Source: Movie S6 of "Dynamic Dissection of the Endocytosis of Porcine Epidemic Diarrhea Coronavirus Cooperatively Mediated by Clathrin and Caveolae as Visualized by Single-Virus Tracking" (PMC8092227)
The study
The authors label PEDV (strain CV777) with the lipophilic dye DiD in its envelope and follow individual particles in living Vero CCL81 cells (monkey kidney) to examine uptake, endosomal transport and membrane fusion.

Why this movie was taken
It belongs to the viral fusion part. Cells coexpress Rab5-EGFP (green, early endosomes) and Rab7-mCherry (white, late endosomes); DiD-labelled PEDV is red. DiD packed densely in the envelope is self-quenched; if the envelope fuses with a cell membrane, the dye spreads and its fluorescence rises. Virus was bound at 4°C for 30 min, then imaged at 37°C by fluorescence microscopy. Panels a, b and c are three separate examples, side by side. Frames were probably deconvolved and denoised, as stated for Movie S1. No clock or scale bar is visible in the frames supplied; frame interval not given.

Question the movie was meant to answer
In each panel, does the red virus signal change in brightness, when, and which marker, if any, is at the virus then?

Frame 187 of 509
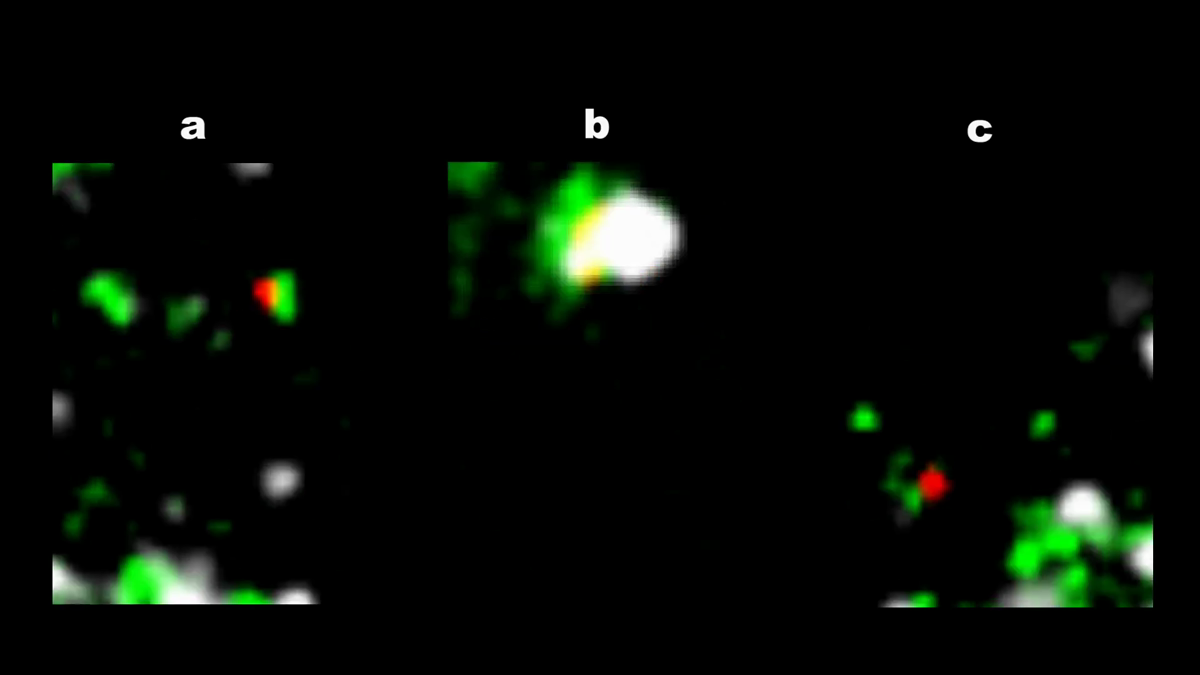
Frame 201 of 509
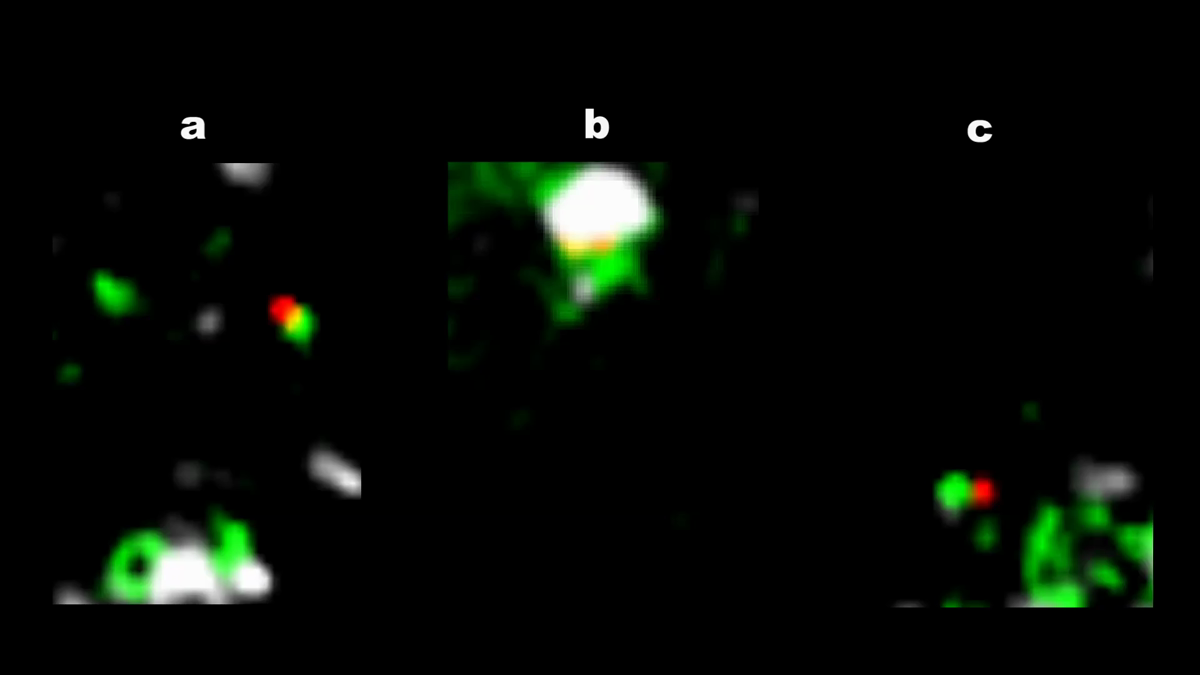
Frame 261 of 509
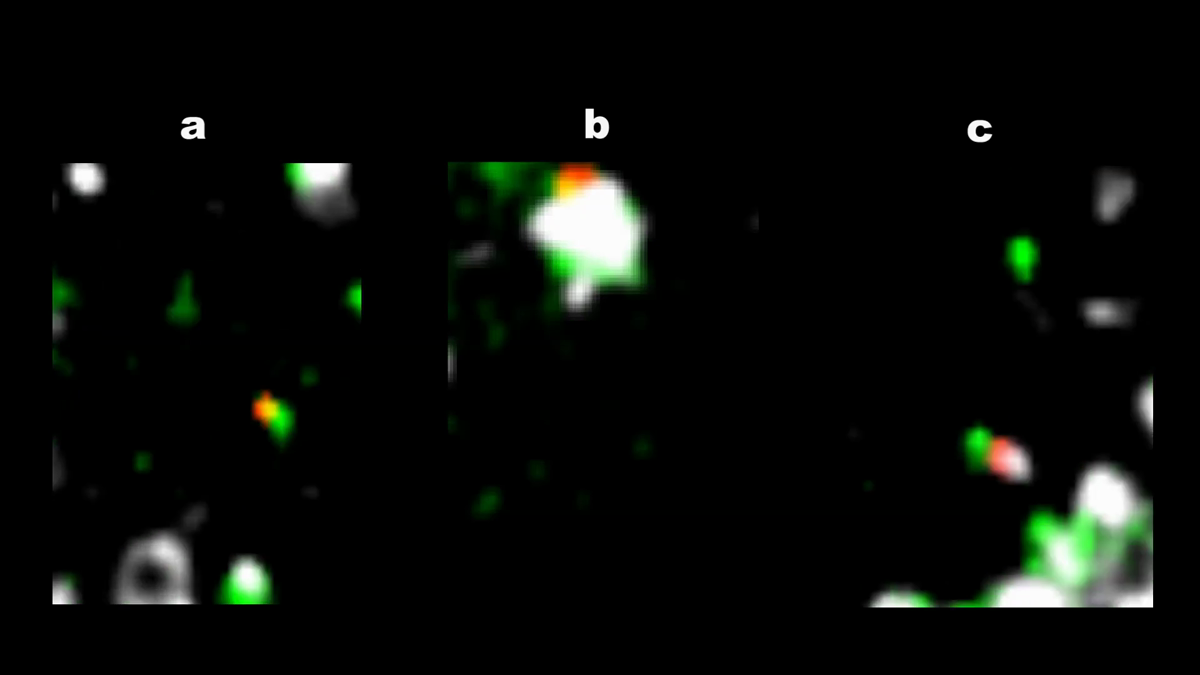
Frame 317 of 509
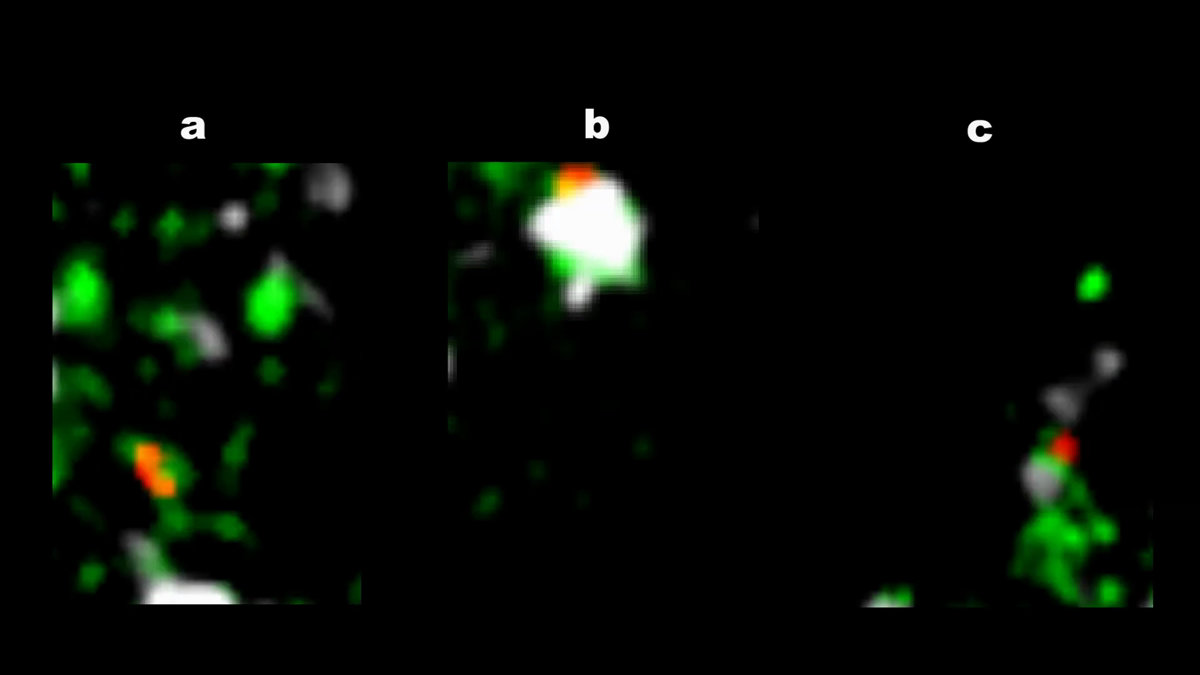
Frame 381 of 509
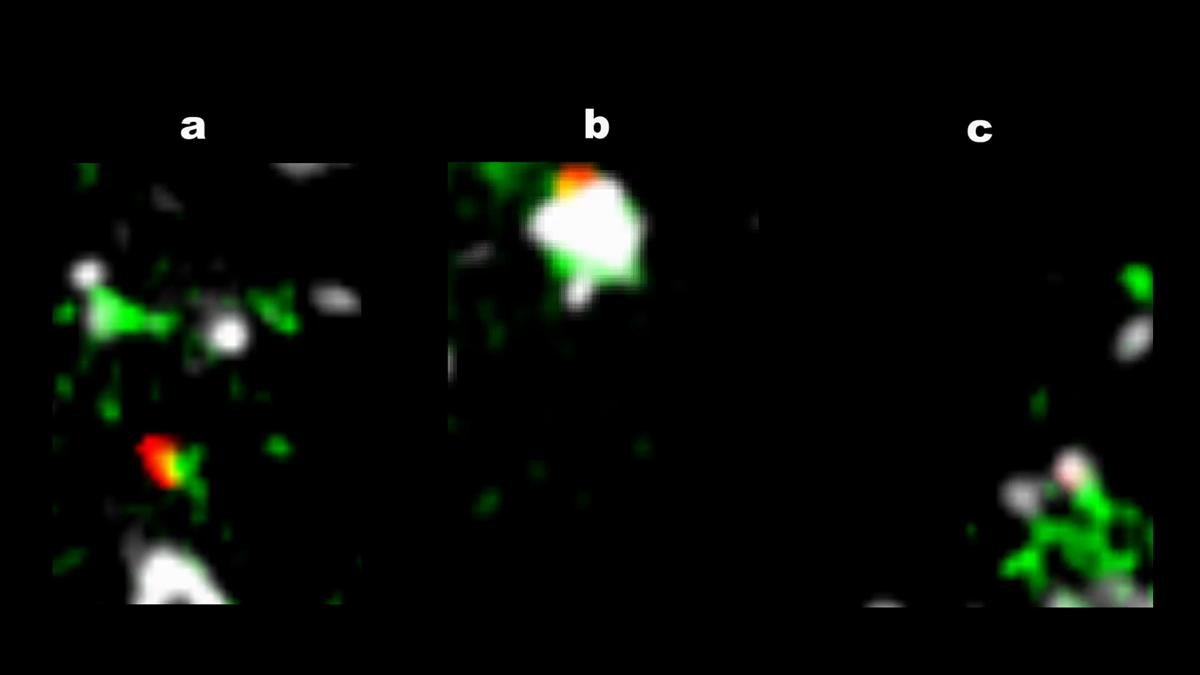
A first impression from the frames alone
Abrupt, lasting DiD rise as a late endosome briefly touches a virus held at Rab5. Seen: DiD keeps its usual size to 281, more than doubles by the next image (286) and stays high until the panel ends at 331. At 290 the particle sits between Rab7 on one side and Rab5 on the other. Rab7 then leaves and Rab5 stays. Established: quenched DiD brightens when it is diluted into a target membrane. Inference: a short early-late contact might supply the trigger (acid, protease or lipid) while the envelope merges with an early-endosome membrane. Scoring fusion only by the lasting marker, or only by the marker at onset, would then give opposite answers. The largest inward shift falls in the same step, so a depth change or a second particle remains possible.

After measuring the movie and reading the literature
Virus brightens as a late endosome passes
In one recorded virus, dye signal more than doubled at an early endosome in the same 4-second image in which a bright late endosome lay against it, and it stayed high after that endosome left; with one event, the touch may be chance, and it was not tested as a cause.

The trigger idea rests on one rise in one particle, and the test it needs, many onsets compared with time-shifted contacts, cannot be run on these files. What follows supports the observation, not the cause.

A PEDV particle in panel a sits beside a Rab5 endosome for over a minute and then enlarges abruptly. DiD area goes from 751 to 1492 pixels between consecutive images (frames 281 and 286), and every later integrated value exceeds every earlier one. The gain is about 2.3-fold in a clipped display. The published trace shows the same step at about 228 s.

In the onset image a bright Rab7 vesicle abuts the particle. Its edge is 126 pixels away one image before and 24 one image after, while Rab5 remains. The first reader saw this correctly, but missed that dimmer Rab7 also touched at 266 and 281.

The evidence on cause is divided. Four of five bright approaches within 15 pixels produced no lasting rise, and silent frame 141 had more Rab7 over the virus than the onset image. Approaches put 19% of images within one image of contact, or 4.5% for true touching; the coincidence was picked after seeing it. In panel b, 12 of 33 images before the visible step touch bright Rab7, and the published traces for panels b and c put Rab7 well ahead of DiD. Against chance, the four silent approaches all came at low Rab5, and no bright approach occurred in the 21 Rab5-high images before onset. Contact alone is not sufficient; contact at a ripe stage is untested.

Nor is fusion itself proven. A second particle hidden beneath the saturated white vesicle would give a larger, notched spot, although none is visible at any threshold tried. The step coincides with the particle's largest jump; earlier jumps did not raise DiD. Red also overlaps green less after the step, so spread into the Rab5 membrane is not shown. No dye was seen on the departing vesicle, which separates from the virus at once.

The paper classes the event as early-endosome fusion. Its plot has the DiD step without a Rab7 peak, and its image strip omits the contact. The nearest outside work, dengue tracking, reports Rab5 endosomes merging with Rab7 ones. Seven searches and the passages read gave no report of a touch-and-leave late endosome at fusion onset. What remains new is that single juxtaposition.

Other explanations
1. Contact-triggered fusion, about 12%. For: same image, closest bright contact, none earlier at high Rab5. Against: n = 1; Rab7 overlap was greater at silent frame 141; no red on the Rab7 vesicle's outer rim before or after (R-B 0.0, 0.1, -0.1; clipped overlay, weak test); from 286 to 291 vesicle and virus separate (vesicle x 100 to 76, virus 131 to 138), so no tether is seen.
2. A second DiD particle, hidden under the saturated white vesicle or carried in by the jump, about 17%. For: post-rise red is elongated (52x37 against 33x30 px at 281) and sometimes notched. Against: no separate red object before or after at thresholds 20-60; Fig. 11A shows one DiD object but omits the onset.
3. Depth, focus or display change, about 8%. For: coincides with the largest jump; green area in the field rises, 4809 to 8469 px. Against: Rab7 area falls, 10111 to 7217; pre-onset DiD follows neither green area (rho 0.05) nor step length (rho 0.20, p 0.21); a 78 px jump at frame 96 gave 571 to 682 only.
4. Contact only in projection or through time lag between channels. Green-red offset did not track velocity (r 0.02, 0.19); Rab7 lag untested. Compatible with any of the above. The remaining 3% is for unlisted causes.

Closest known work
Nearest: PMC8092227 (source, opened), the same event and DiD step; left as new is only that a bright Rab7 vesicle abuts the virus in the onset image and leaves.
PMC2592694 (opened, passages): DiD dengue, 80% fusion in late, 15% intermediate, 5% early endosomes; 45% of virus-carrying Rab5 endosomes merge with existing Rab7 endosomes. Same assay; there Rab7 is acquired, here it leaves.
PMC4065388 (opened, passages): avian retrovirus content release from Rab5-only or Rab5/Rab7 compartments; early fusion needs no late-endosome touch as described.
PMC2951369 (opened, passages): late-endosome anionic lipid supports dengue fusion; possible mechanism, no contact imaging, other virus.
PMC9359993 (opened, passages): kiss-and-run of Rab5 vesicles with sorting endosomes; no virus.
PMC5026700 (abstract only): kissing or complete fusion of late endosomes with lysosomes.

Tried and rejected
Splice or repeated-image artefact: images held 5 frames, no splice found at the step. Visible second particle: none down to threshold 20. Dye transfer to Rab7: no red rim. Green-red lag: none. Jump or green field as cause: no pre-onset correlation. Panel c as replicate: late red hidden and tracker jumps. Panel b as replicate: it works as a positive control (area 1844 to 3518 px at 166), but Rab7 touches in 12 of 33 earlier images, so no onset contact can be singled out. S5c as measured control: tracking failed. Two scripts stopped with errors; the traces used from 13 had been saved.
Changed on review: the earlier draft's claim that vesicle and virus move off together was wrong and is removed.

